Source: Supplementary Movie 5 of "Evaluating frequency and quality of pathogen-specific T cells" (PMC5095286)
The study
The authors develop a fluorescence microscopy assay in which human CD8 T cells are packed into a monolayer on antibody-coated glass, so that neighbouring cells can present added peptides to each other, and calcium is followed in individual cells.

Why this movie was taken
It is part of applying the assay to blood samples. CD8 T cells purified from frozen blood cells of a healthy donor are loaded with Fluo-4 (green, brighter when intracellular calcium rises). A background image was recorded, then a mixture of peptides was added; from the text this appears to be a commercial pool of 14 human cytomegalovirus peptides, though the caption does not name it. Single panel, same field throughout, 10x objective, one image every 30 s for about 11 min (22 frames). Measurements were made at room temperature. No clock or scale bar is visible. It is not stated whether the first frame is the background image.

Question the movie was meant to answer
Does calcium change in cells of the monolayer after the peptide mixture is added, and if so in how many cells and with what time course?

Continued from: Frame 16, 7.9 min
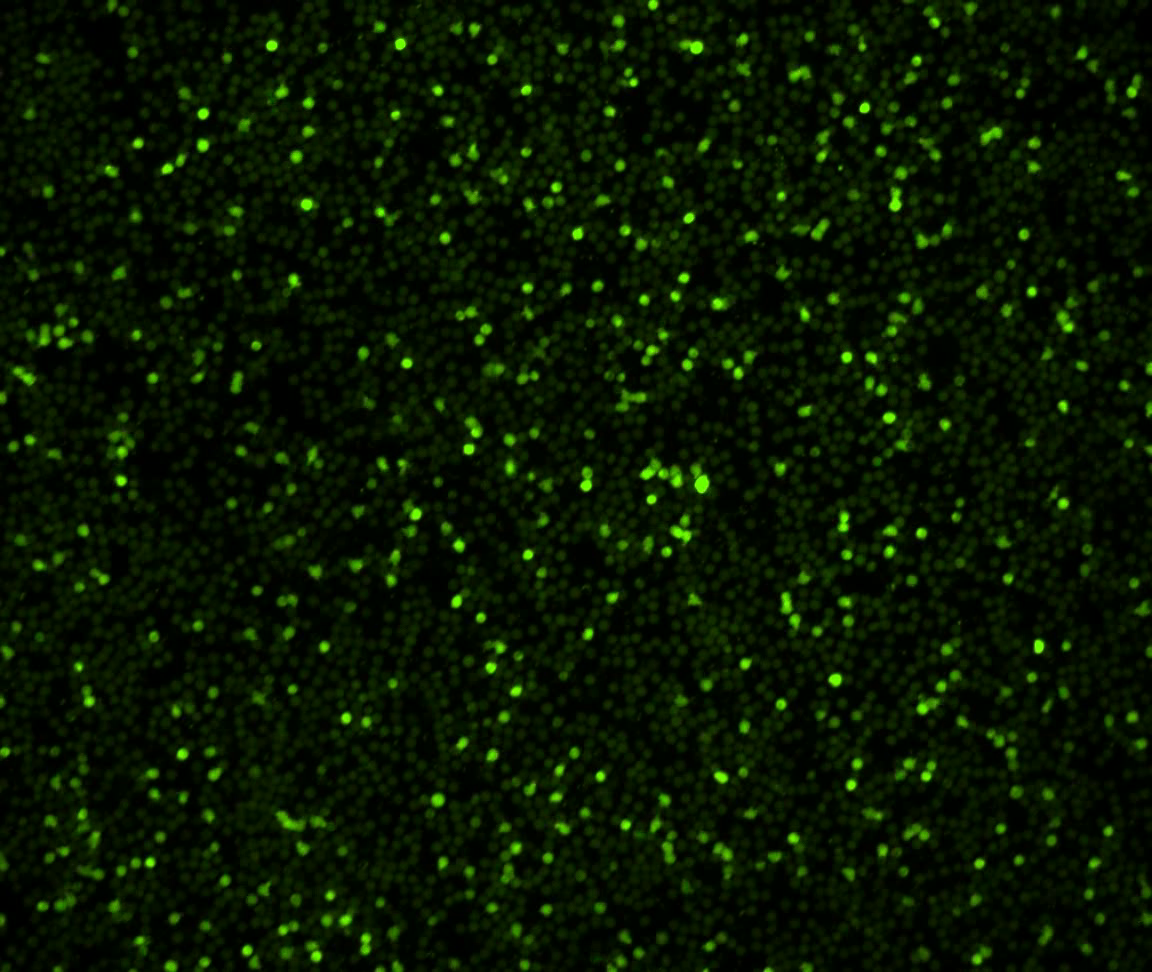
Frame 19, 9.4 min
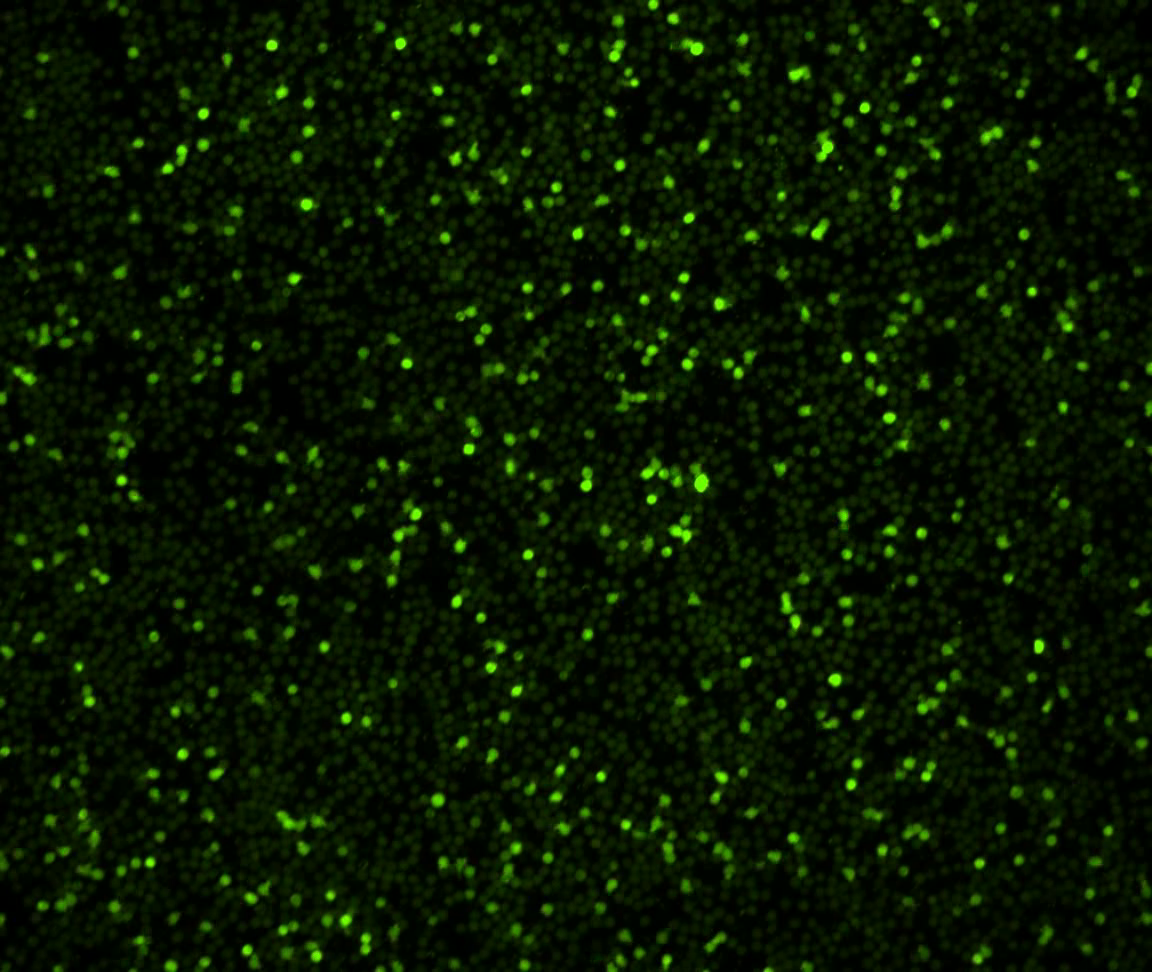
Most responding CD8 T cells hold their calcium plateau, their Fluo-4 signal almost unchanged over these 1.5 min, so receptor signalling is probably still keeping store-operated entry and pumping near balance. Against that steady background, single cells continue to flare abruptly and asynchronously. The cell that flared beside a responder in the upper right at 7.9 min fades to about half by 9.4 min. Others brighten in the upper left and left of centre at 8.9 min, then at the top middle and again in the upper right at 9.4 min.

All four of these new flares arise in dim cells touching a cell that was already bright. Only about one resting cell in six has such a contact, so chance alone is an unlikely explanation, and something passing between the two cells probably triggers the flare. Perforin delivered by a responder to a neighbour that presents peptide would do this. Late antigen recognition by the second T cell at that contact remains possible, and a membrane-integrity dye would help separate these. The dim majority stays at rest, so neither the plateau nor the flares spread through the sheet.

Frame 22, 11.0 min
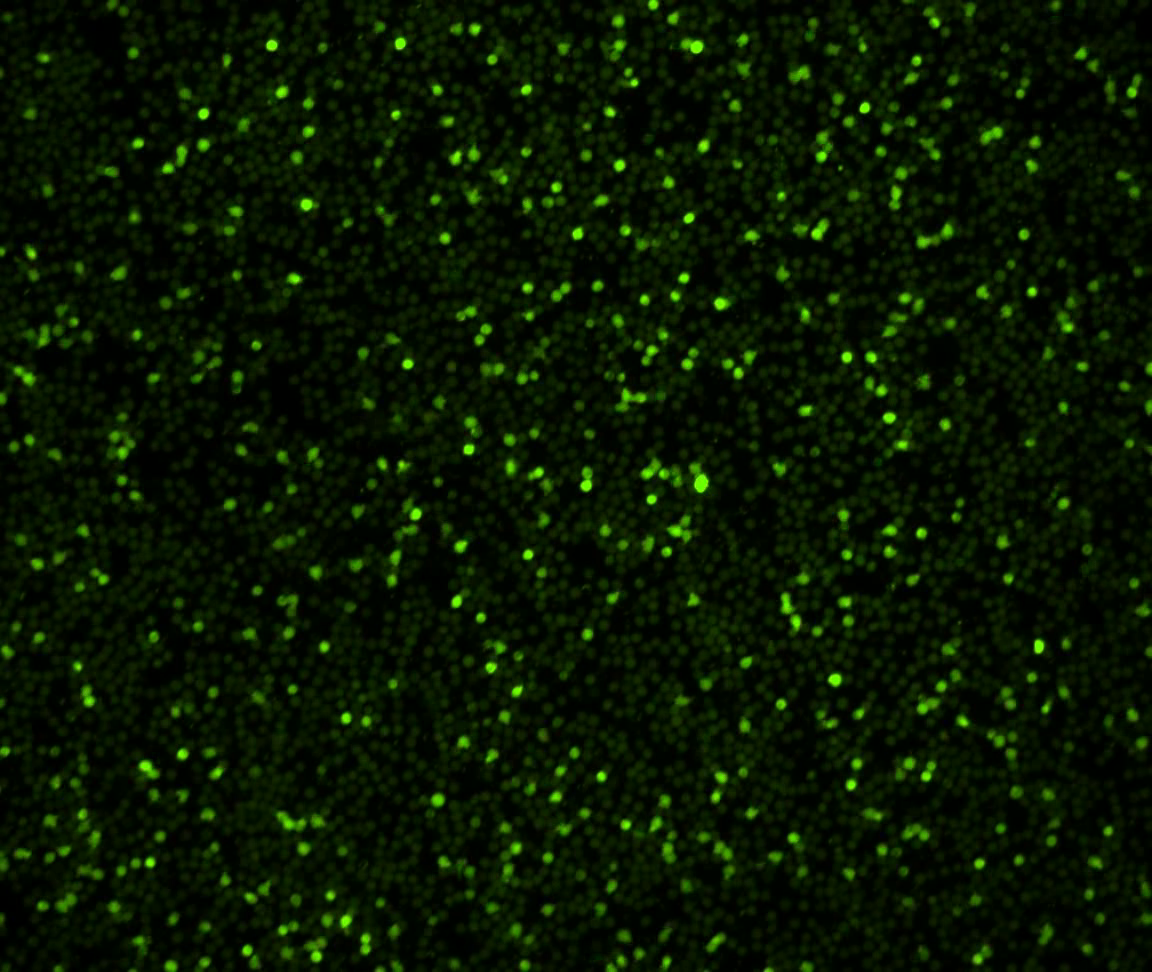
Most responding CD8 T cells still hold elevated calcium at the end of the movie, with Fluo-4 nearly constant over these 1.5 min, so signalling probably remains active in a scattered minority while most cells stay at rest.

Brief flares continue on top of this plateau. The upper-right cell bright at 9.4 min has lost about a quarter of its excess by 10.0 min, half by 10.5 min and two thirds by 11.0 min, and the top-middle flare has faded similarly. A dim cell touching a responder above the centre flares at 10.0 min and is already dimmer at 10.5 min, yet stays above rest. Another begins to rise in the lower left at 10.5 min and is very bright at 11.0 min, again beside a moderately bright cell. Retained signal argues against immediate rupture and complete dye loss. It fits calcium clearance after a late T-cell response, or membrane repair after a perforin hit, and the movie cannot separate these.

Overall, about 380 of nearly 5,000 cells, roughly 8%, raise calcium, and about 70% of them have begun by 3.1 min. Without a no-peptide control their antigen specificity remains an inference.

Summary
Packed CD8 T cells can display added peptides on their HLA class I to one another, and a cell whose receptor fits is known to raise calcium by ER store release followed by Orai entry. At 0.0 min most cells are at rest, while about one in twenty is already bright and mostly stays so. Calcium changes little at 0.5 min, though a few bright cells shift or vanish, as if liquid was added. About twenty cells raise calcium by 1.0 min, more than a hundred others by 1.6 min, and recruitment continues strongly to 3.1 min. Single-cell rises mostly take from under 30 s to about a minute, and responders then become elongated or irregular. By 4.7 min about half of the responders have dropped partway, and from about 6.3 to 11.0 min most hold a plateau above rest, probably with Orai entry and pump extrusion near balance. Late starters trickle in. From 3.1 min, and mainly after 5.8 min, isolated cells touching responders flare and then fade over one to several minutes. Most cells remain at rest, and no calcium wave crosses the sheet.

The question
The movie largely answers it. Calcium rises in a scattered minority, about 380 of nearly 5,000 visible cells, or roughly 8%; this automated count is approximate, and includes the flaring cells. Frames 0.0 and 1.0 min bracket the first responses, 1.6–3.1 min show the main recruitment (about 70% of responders), 4.7 min the partial decline, and 6.3–11.0 min the plateau with late flares. Peptide specificity stays unproven because there is no peptide-free control of these cells and the addition time is unmarked. In the paper's own control movie, a CD8 T cell clone given a non-stimulatory peptide shows only about ten of some 3,000 cells brightening in a similar time, which argues against the assay itself causing a mass response. If 0.0 min is the background image, as the shifted cells suggest, delays after peptide run from under a minute to several minutes.

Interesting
1. Eleven resting cells jump to an unmeasurably bright signal within 30 s, and all eleven touch a responder, where fewer than two would by chance; other late starters touch a bright cell in under a third of cases. All but one fade, typically halving in one to two minutes. They could be perforin hits on peptide-presenting neighbours, or antigen recognition at that contact. Confidence is high in the contact and low in the cause, and in the paper's patient movie some flares lack such a contact. Propidium iodide and perforin inhibition would help.

2. Responders lose their round outline, with length-to-width ratio rising from about 1.12 at 1.6 min to 1.25 by 4.2 min, while initially bright cells stay near 1.1. Responders are probably spreading or polarising toward presenting neighbours; the shape change is clear, its target is not at 10x. Higher magnification with actin and centrosome labels would test it.

3. Responders differ in onset and course: most hold at more than half of their peak to 11.0 min, about twenty return nearly to rest, and about twenty fall far and rise again. The variation is clear, its cause is not. It could reflect receptor affinity, peptide identity or local presentation. Single peptides at graded doses, then tetramer staining or receptor sequencing of tracked cells, could separate these.

